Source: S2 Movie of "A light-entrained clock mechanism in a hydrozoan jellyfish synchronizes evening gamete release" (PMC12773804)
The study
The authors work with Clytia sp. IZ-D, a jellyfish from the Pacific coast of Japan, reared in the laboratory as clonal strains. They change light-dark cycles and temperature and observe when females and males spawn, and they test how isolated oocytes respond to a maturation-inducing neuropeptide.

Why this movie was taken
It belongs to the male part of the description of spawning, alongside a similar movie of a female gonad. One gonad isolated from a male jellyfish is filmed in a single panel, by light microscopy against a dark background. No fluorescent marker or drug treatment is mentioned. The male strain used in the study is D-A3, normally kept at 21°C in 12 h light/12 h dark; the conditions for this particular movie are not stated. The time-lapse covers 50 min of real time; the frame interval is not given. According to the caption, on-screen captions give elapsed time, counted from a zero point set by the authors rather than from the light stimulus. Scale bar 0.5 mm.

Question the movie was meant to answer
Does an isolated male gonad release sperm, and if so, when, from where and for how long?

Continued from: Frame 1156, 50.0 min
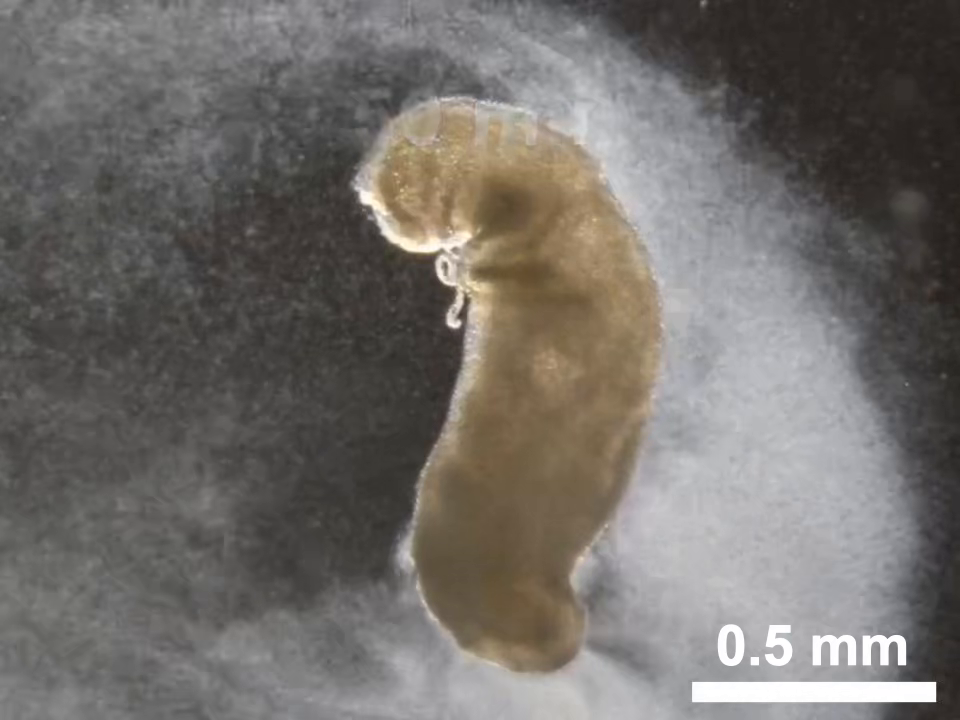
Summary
The isolated testis probably carries both its sperm store and enough machinery to release it. In *Clytia hemisphaerica*, light-sensitive neurosecretory cells in the gonad ectoderm secrete a neuropeptide that triggers spawning (PMC5756024); this movie does not show the trigger. Frame times match the authors' clock, whose zero is at the start, to within about 1 min.

At 0 min no plume leaves the testis. Grains gather beside the hook's flank from about 1 min, and thin threads reach that wall briefly at 3.6 min and repeatedly from 4.3 min. Release stays weak and intermittent until about 13 min. From about 13.5 to 23 min, separate streams leave both sides. Shedding is heaviest from about 24.5 to 45 min: a mound builds on the mid-flank from 32 min, then bursts follow at the hook's crown (about 42 min) and lower flank (about 43.5 min), with a further site on the concave wall. Currents spread the sperm. After about 47 min fresh streams are scarce and the cloud slowly fades. The hook has paled since about 37 min and the mid-body follows, while the lower body stays denser, suggesting regional emptying.

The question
Does it release sperm? Clearly it releases material, almost certainly sperm: rooted streams and the wall-bound mound at 35.3 min grow into the extensive cloud at 50.0 min, although individual sperm are not resolved.

When: the authors put onset at the start of the movie. Wall-rooted output is first seen at about 4 min, and sparse release from about 1 min is likely. Without the light stimulus the delay after it cannot be read.

Where: several sites, mainly along the convex flank and hook, plus about three on the concave side. No pores are resolved; rupture of the gonad ectoderm is the known route in hydrozoans (PMC5756024).

How long: at least 40 min, similar to the roughly 40 min the authors give for their female gonad. Output declines after about 45 to 47 min, but haze at the lower pole hides whether it has ended.

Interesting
1. Outlets switch on and off independently (4–12, 13.5–23 and 39–45 min). Sperm may mature in local packets, or small ectodermal gaps may open and reseal. I am fairly confident of the intermittency, less of the cause. High-magnification imaging with labelled ectodermal membranes and sperm nuclei would test this.

2. The mid-flank mound clings to the wall, its edge advancing only about 10 to 25 µm per minute (32–37 min) and then stalling. Mucus, cohesion or delayed activation of motility could hold the sperm; slow water near the wall is another explanation. In *C. hemisphaerica* males lacking the peptide's receptor, released sperm also stay at the gonad surface (PMC7053711), so the same signal might promote dispersal. Confidence is moderate that the mass is held, low about why. High-speed imaging of sampled sperm with and without added peptide, mucus staining and tracer beads would separate these.

3. The testis shortens by nearly a fifth as release intensifies (about 19–34 min), then regains its length while bursts continue (37–50 min), and the hook pales as it lengthens. Contraction may help the heavy phase begin but is not needed for the largest burst; muscle tone may instead adjust to emptying. Confidence is high for the length change and low for its cause, because tilt and unbending also change apparent length. Three-dimensional imaging with labelled nuclei, with and without a muscle relaxant, would test it.

